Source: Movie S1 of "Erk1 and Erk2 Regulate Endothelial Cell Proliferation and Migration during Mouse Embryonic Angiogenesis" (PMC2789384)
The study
The authors delete the kinase genes Erk1 and Erk2 in endothelial cells, in mouse embryos and in primary cultures, and test what the two genes do in blood vessel formation and in cell behaviour.

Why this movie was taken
It is the control for a scratch wound assay; Movie S2 shows the double knockout cells. The caption calls these cells Erk1/2 wild type. In the text, controls are primary aortic endothelial cells, usually Erk1-/-;Erk2fl/fl, infected with lentivirus without Cre, so ERK2 is kept; the exact genotype here is unsure. A confluent monolayer was treated with mitomycin C (which blocks cell division) and scratched with a 10 µl pipette tip. Single panel, greyscale fluorescence; the signal is probably GFP from the lentivirus, but the caption does not say. The assay was imaged over 24 h; 73 frames would make about 20 min per frame (our estimate). No clock or scale bar is visible in the frames supplied.

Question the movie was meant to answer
How do control endothelial cells at the edges of a scratch behave over time, and does the cell-free area change?

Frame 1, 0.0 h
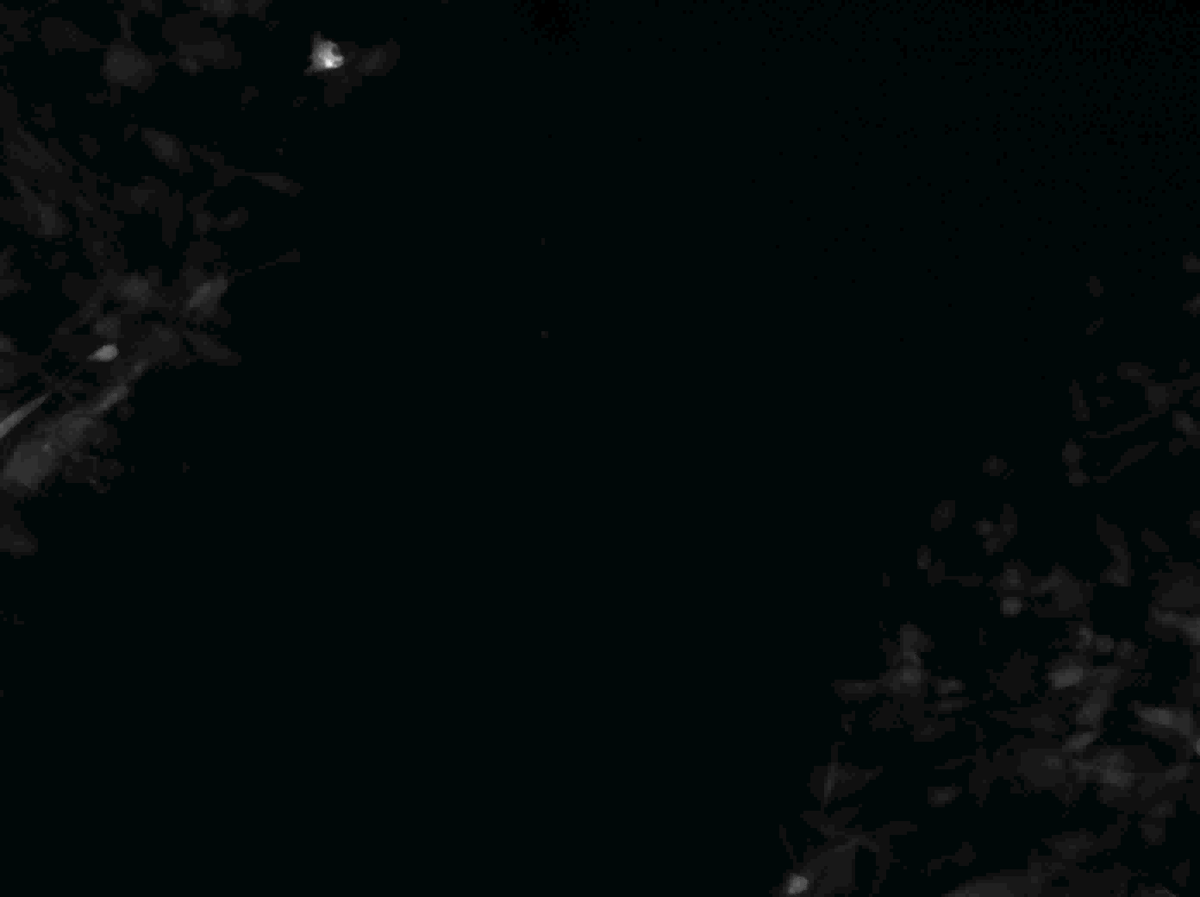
These are primary mouse aortic endothelial cells, the cells that line blood vessels, grown to a confluent sheet and then cut with a pipette tip. Such cells normally hold each other in place through junctions and matrix adhesions. In other endothelial wounds, losing neighbours on one side frees the margin cells to polarise, push actin-rich lamellipodia onto the bare substrate and pull on new adhesions, while growth factor signals acting partly through ERK1/2 support motility and division. Mitomycin C was added to stop division, so if the block holds, any closure should come mainly from migration and spreading. These controls are expected to keep ERK2, and so give the baseline for the double knockout.

The sheet has just been split: two facing populations flank a broad gap with almost no detectable cells, so no repair is evident yet. Both margins are ragged. Some cells are elongated, several lying roughly along the wound edge on one side, while a few compact, bright ones are probably rounded or damaged by the scrape, or simply strong expressers. Brightness varies widely from cell to cell, as expected if the signal is lentiviral GFP delivered in uneven doses. Dim or uninfected cells could therefore be missed, and the true edge may lie slightly further into the gap than the signal shows.

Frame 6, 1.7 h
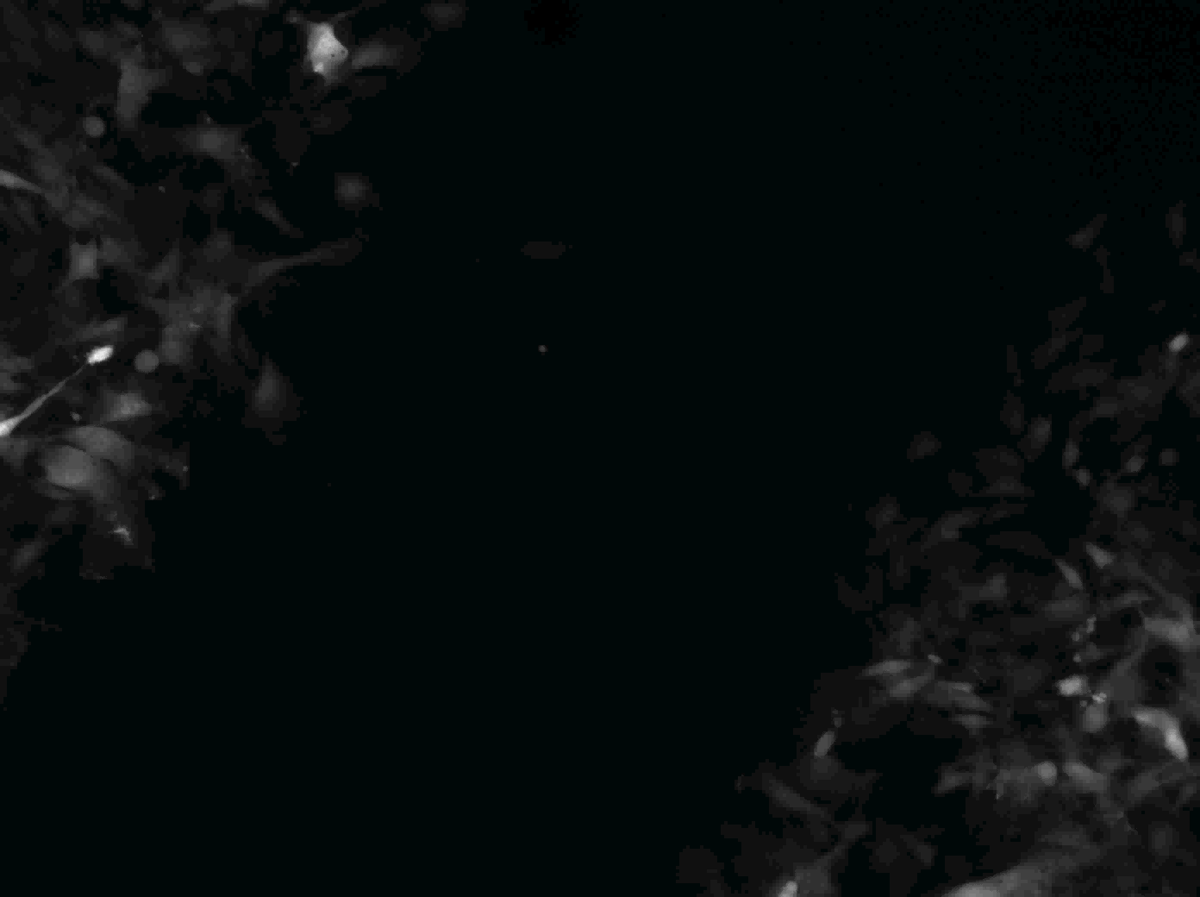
The margin cells are already moving into the wound, within two hours of losing their neighbours. On one side, a cell lengthens a slender process into the gap, while a nearby cell leaves the ragged edge, becomes compact around 1 h, then elongates again further out. Below them, a broad, fan-like front with a brighter rim spreads by 0.7 h, probably a lamellipodium driven by actin assembly and gripping new matrix adhesions. The opposite margin also advances, most clearly where it reaches furthest into the gap. Cells lead individually rather than as one smooth front, suggesting loose coupling at the edge.

The whole sheet also brightens, so newly detectable dim cells may exaggerate the advance; the cells that can be followed show that some of it is real. A faint, elongated cell-like body in mid-gap may be a survivor or a resettled cell. Two round cells now stand out within the sheet, but no division is visible. Most of the gap remains open, and the frames cannot show ERK's contribution.

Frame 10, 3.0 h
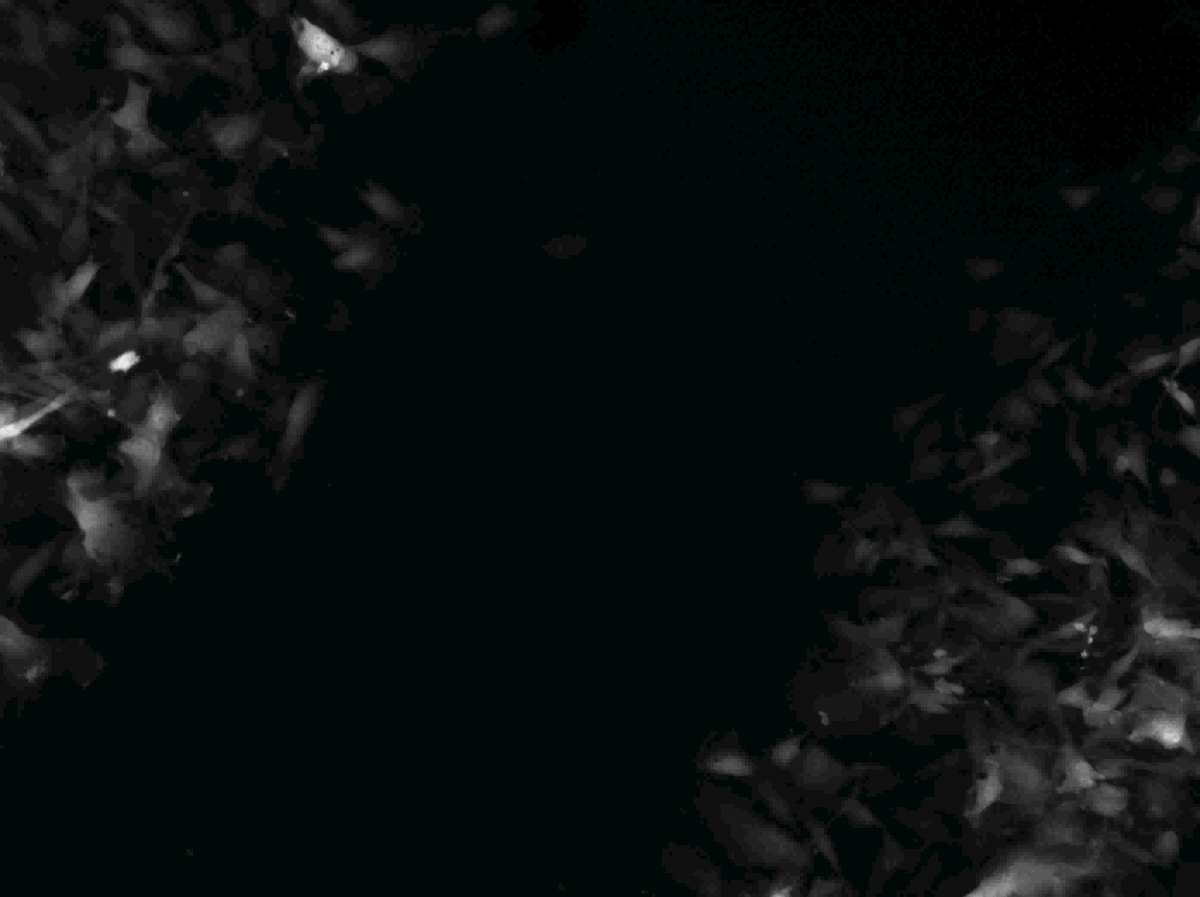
Both margins now push further into the wound, and the leading cells are crawling as whole bodies as well as extending processes. The cell that had reached into the gap with a slender process draws its rear forward by 2.0 h and becomes a short, compact body beyond the edge. This fits a cycle of front adhesion, actomyosin contraction and rear release. A second elongated cell follows it, and the neighbouring round cell lengthens by 3.0 h, forming a loose trio ahead of the sheet. Lower down, a cell spreads broadly, then narrows into a spindle roughly along the margin, so polarity is still being revised.

The opposite edge advances as separate, mostly elongated cells, again suggesting weak coupling. The mid-gap body shifts slowly and steadily in one direction, which favours an attached, migrating cell over debris. The two round cells noted earlier vanish by 2.0 h; they may have detached or respread. The gap has narrowed modestly, although continued brightening exaggerates this.

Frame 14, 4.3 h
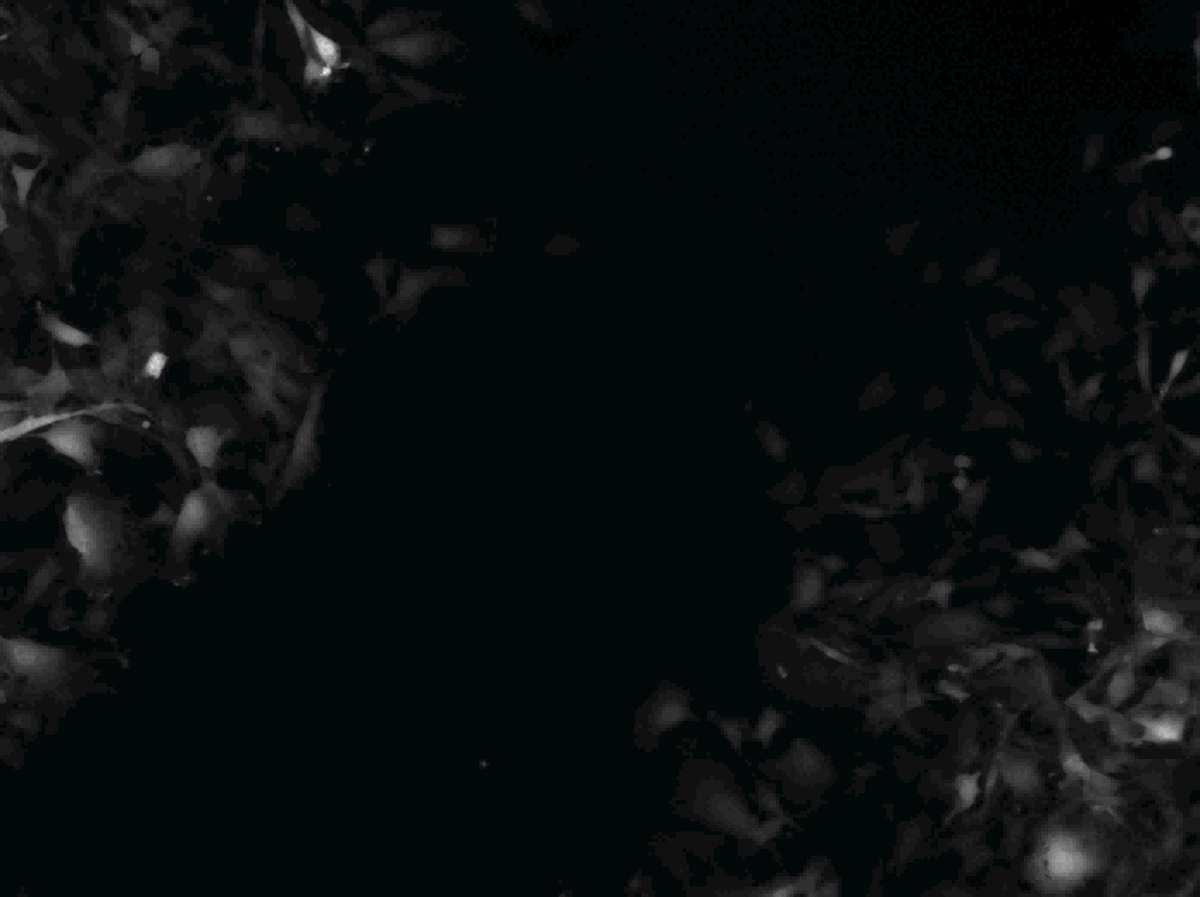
The wound keeps closing through individual crawling, with cells exchanging contacts as they go. The loose trio moves deeper into the gap, its foremost cell turning to point across the wound and closing much of the distance to the mid-gap cell. That cell barely moves now, so its earlier drift has paused. Across the gap, scattered leaders also advance, one lengthening before its body moves forward. By contrast, the spindle along the margin stays put, so being at the edge does not guarantee invasion. Just behind it, one of two touching cells shifts toward the wound while a thin bridge links them, probably a stretched adhesion or trailing process.

Two spread cells, one in each population, round up by 4.0 h, and each is replaced by two small, adjacent bodies at 4.3 h. The same sequence in both places fits mitotic rounding and cytokinesis better than fragmentation or blebbing, although respreading is not yet seen; these cells may already have been past DNA replication when mitomycin C was added. Deeper in the sheet across the wound, a bright spread cell rounds up, by contraction, loosening adhesion or early mitosis; its fate is unclear.

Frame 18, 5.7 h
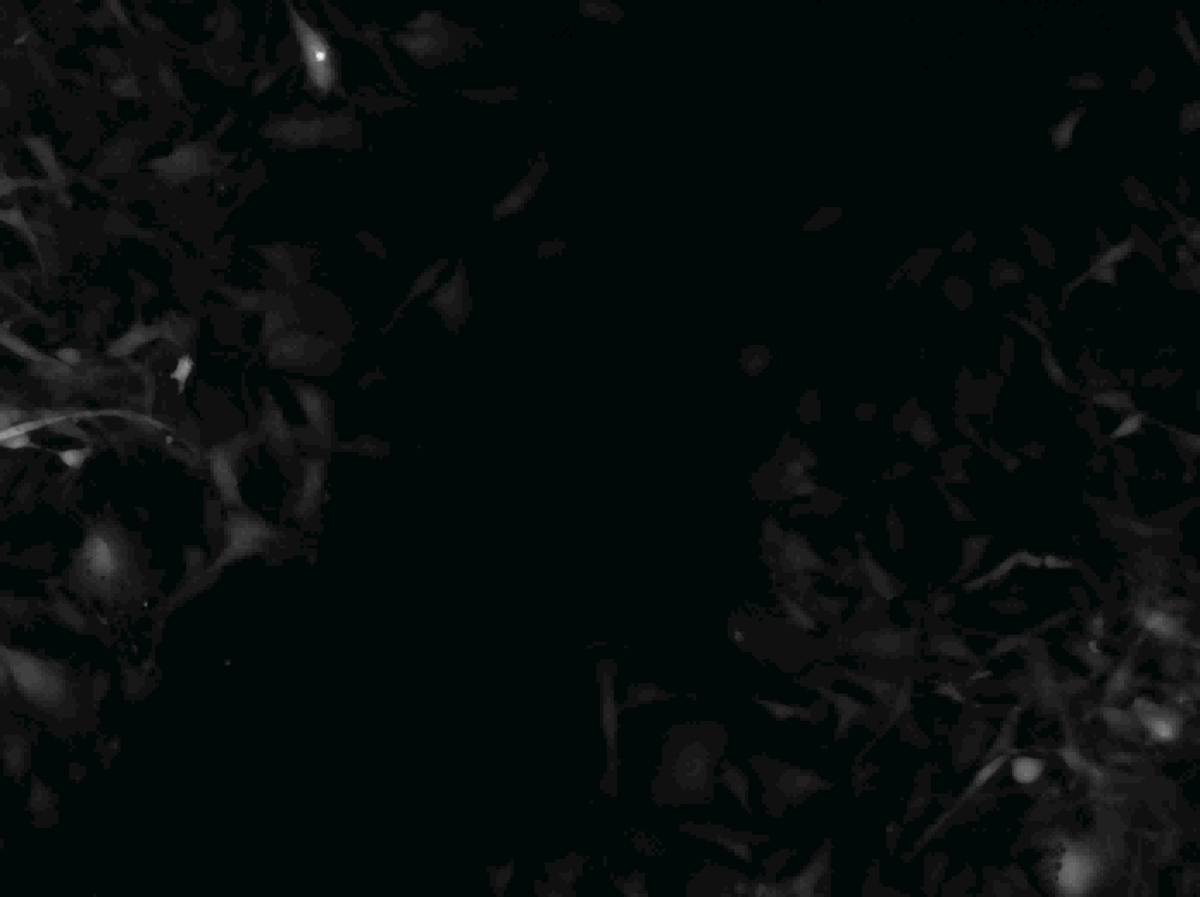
Migration still drives closure, but cells in both populations also divide despite mitomycin C. In the clearest case, behind one margin, a spread cell contracts by 4.7 h, becomes spherical at 5.0 h, then splits into two bodies by 5.3 h. They remain joined by a thin bridge as they begin to respread. This sequence fits mitotic rounding and cytokinesis. On the opposite side, the pair that appeared at 4.3 h separates by 4.7 to 5.0 h, a compact cell nearby becomes two bodies at 5.0 h that move apart, and a bright round cell becomes a pair by 5.7 h. Such cells had probably finished replicating their DNA before treatment, or escaped the block. A few divisions add little to closure.

The trio's foremost cell becomes a spindle and veers obliquely past the nearly stationary mid-gap cell, while its two followers elongate side by side. Near the margin spindle, a short process now enters the gap. On the opposite side, one leader crawls inward, another travels mostly along the margin and rounds, and a spread cell at the edge becomes a thin spindle farther into the wound. The gap narrows although the signal dims overall, so brightening cannot explain this advance.

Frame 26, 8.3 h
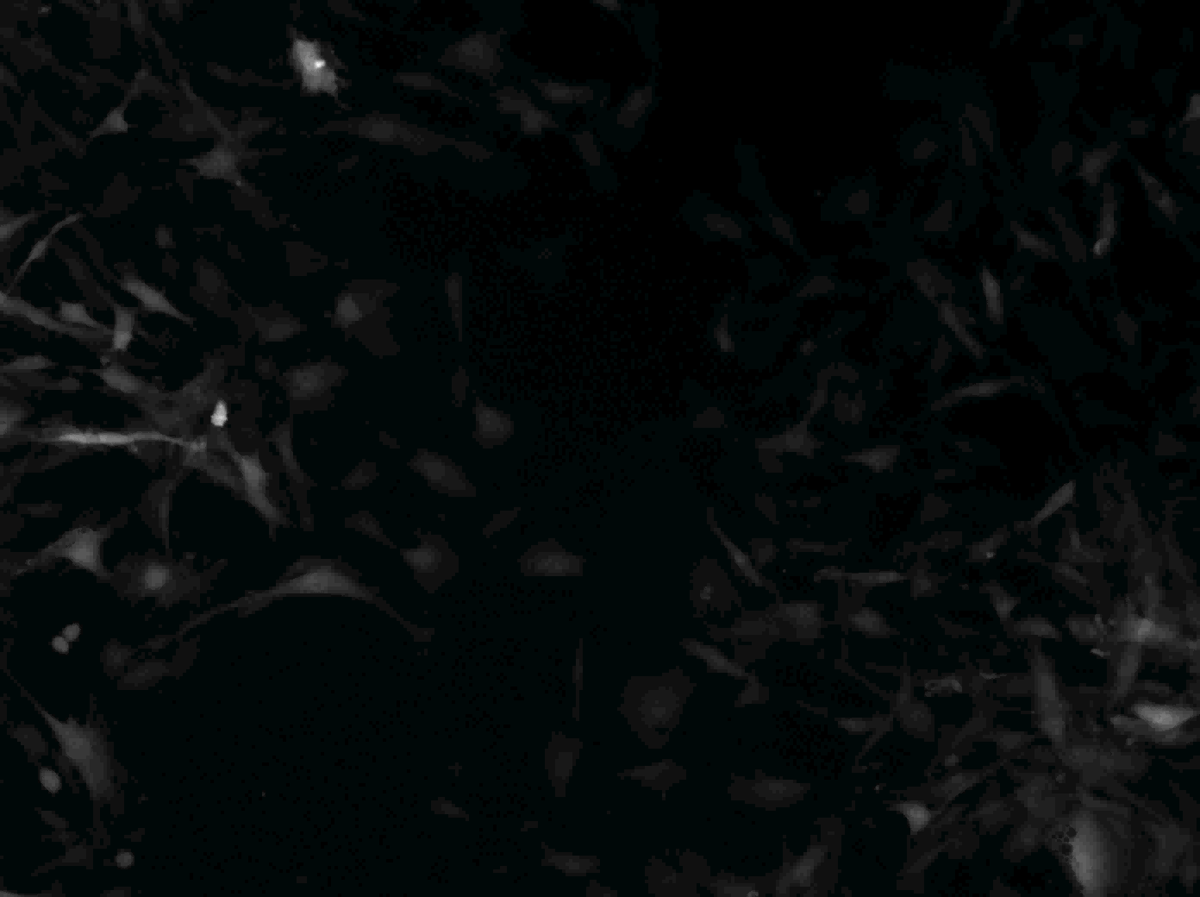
Cells from the two margins are nearly meeting across the middle of the wound, and migration still does most of the work. From the opposite side, the thin spindle shortens by 7.0 h, then its body crawls lengthwise toward cells from the facing margin, apparently trailing a slender process, probably a late-releasing rear. One trio follower moves mostly along the gap, also drawing out a long tail, so direction remains individual. The flanking sheets are no brighter than at 5.7 h, so the advance is not a product of better detection.

Below, a large bare area persists under a margin cell stretched into an arch. Its smooth concave edge suggests actomyosin tension between anchored ends.

Division continues. A spread cell rounds by 6.0 h, is two bodies by 6.7 h, and its probable daughters separate and respread. Beside a long process in the sheet, a compact body at 7.0 h is a round pair at 7.3 h. A triangular cell at 7.7 h becomes a sphere at 8.0 h and an equal pair at 8.3 h, as expected of mitotic rounding and cytokinesis. Mitomycin C is therefore leaky here, and proliferation may contribute modestly to repopulation.

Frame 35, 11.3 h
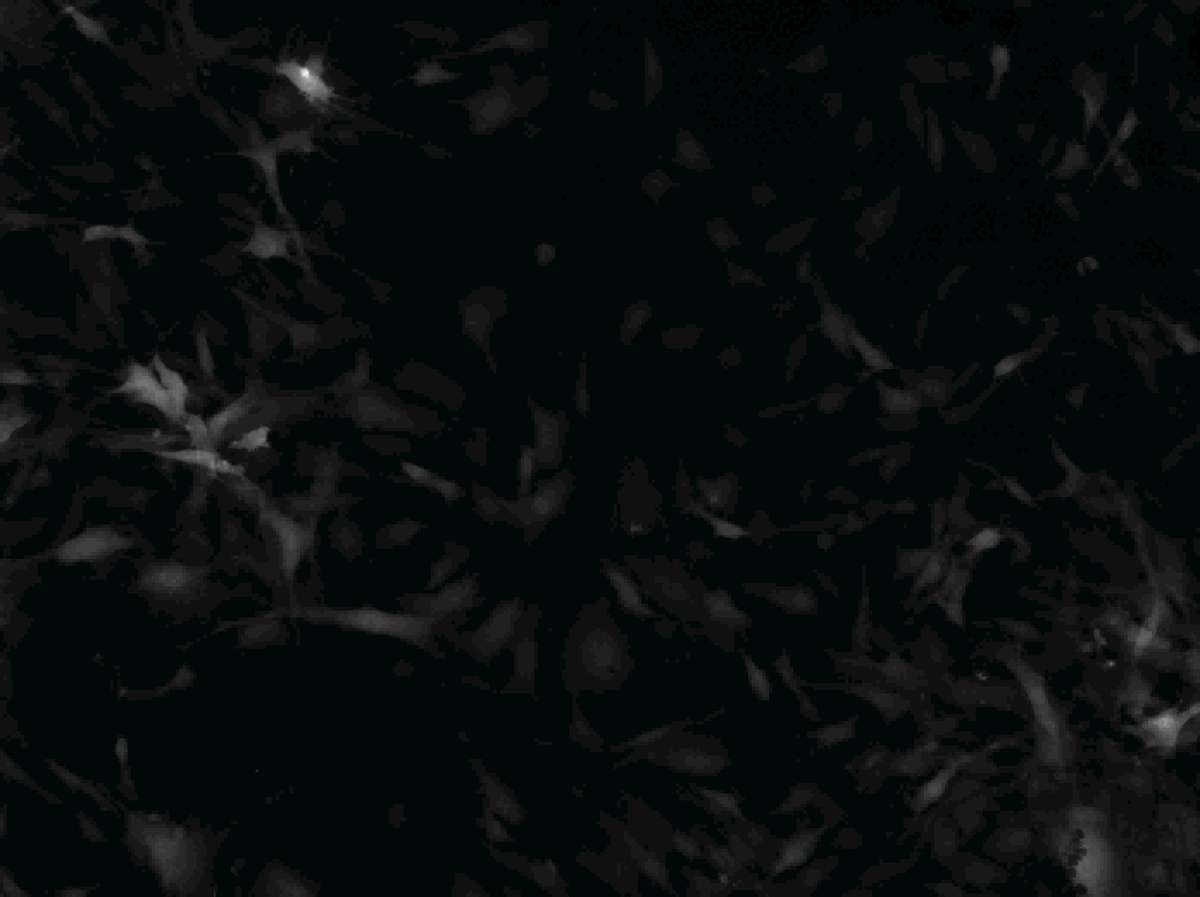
The two populations now mix across the central wound, so closure has moved from crossing bare substrate to settling among cells from the other side. Without a continuous front to hold them, cells fill the gap singly. A broad, rounded cell crawls steadily from the opposite margin toward the facing sheet without elongating, so invasion does not require a spindle shape. Cells also thin out the empty upper gap.

The bare area below shrinks mainly from the opposite side, as cells enter along its flank. The arched cell still borders it, but flattens and slides lengthwise rather than invading. An elongated cell behind comes down and touches it with a slender process, so its anchors are probably shifting; the flattening alone does not show whether its tension falls or rises.

In the sheet, several bright cells converge into a cluster. Beside them, the bright cell that had stayed compact since the scratch becomes broader and ragged by 11.3 h, through late spreading or damage.

Division goes on. The pair from 8.3 h lengthens by 9.0 h and separates by 9.3 h, and one daughter then crawls with new processes. A second round cell becomes a pair by 8.7 h whose members part and extend processes by 9.7 h. In the upper gap, a round cell at 10.0 h is two bodies at 10.3 h.

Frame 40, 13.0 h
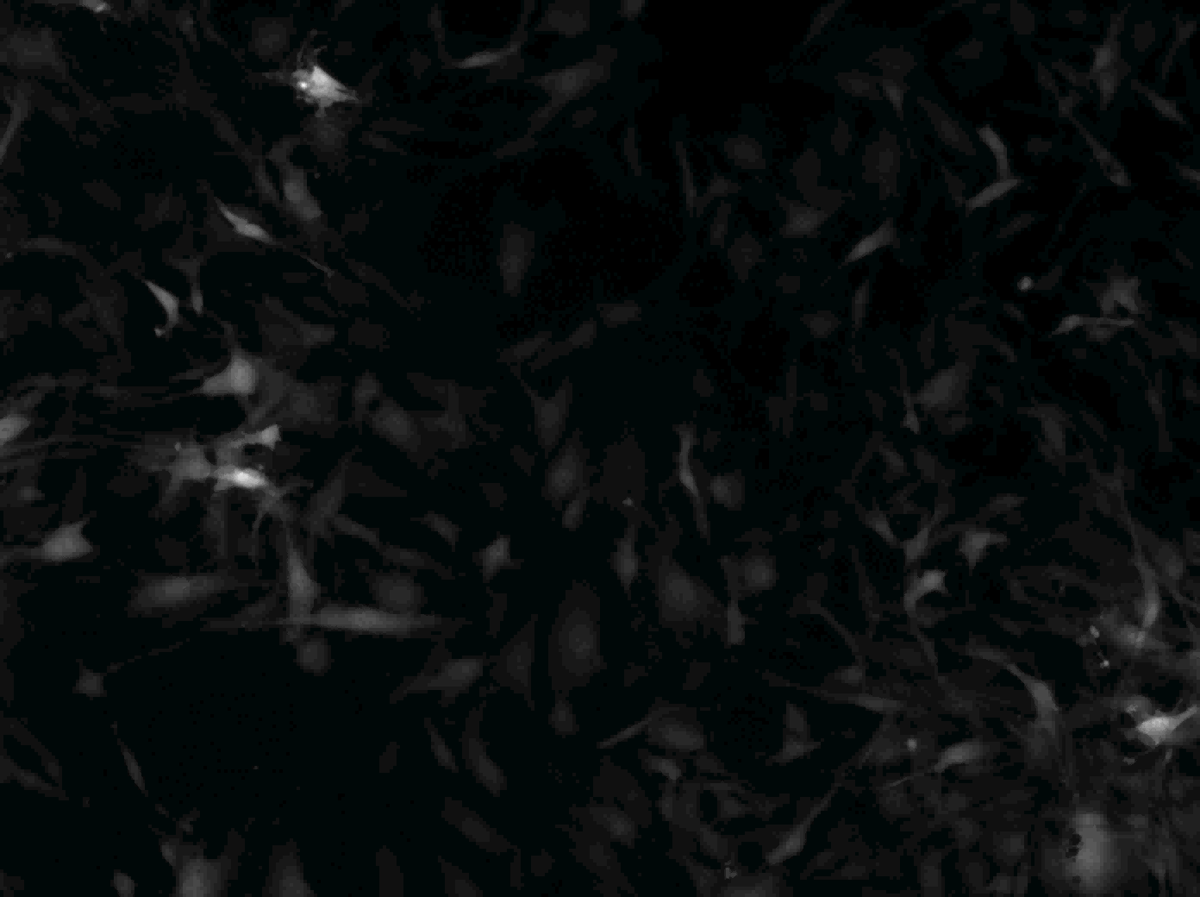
The cells no longer share an obvious wound direction and instead turn on local contacts, so closure slows into patchy infilling. In the bright cluster, one cell contracts to a compact shape at 11.7 h, then spreads and pulls clear by 12.3 h, which suggests weak, reversible adhesion. The ragged cell beside it stays attached with much the same shape and neither spreads nor moves on. Above them, two spindles crawl together, meet tip to tip around 12.3 h and then turn, possibly contact inhibition of locomotion.

Behind the arched cell, the elongated cell's body follows its slender process down to the bare area. The arch is now nearly straight, as a taut edge between two anchors would be. That bare area persists: cells edge in along its far flank, but a compact cell on its near side crawls away, trailing a process. In the upper gap, one cell migrates steadily lengthwise along the wound. I see no clear division, and late brightening exaggerates the filling.

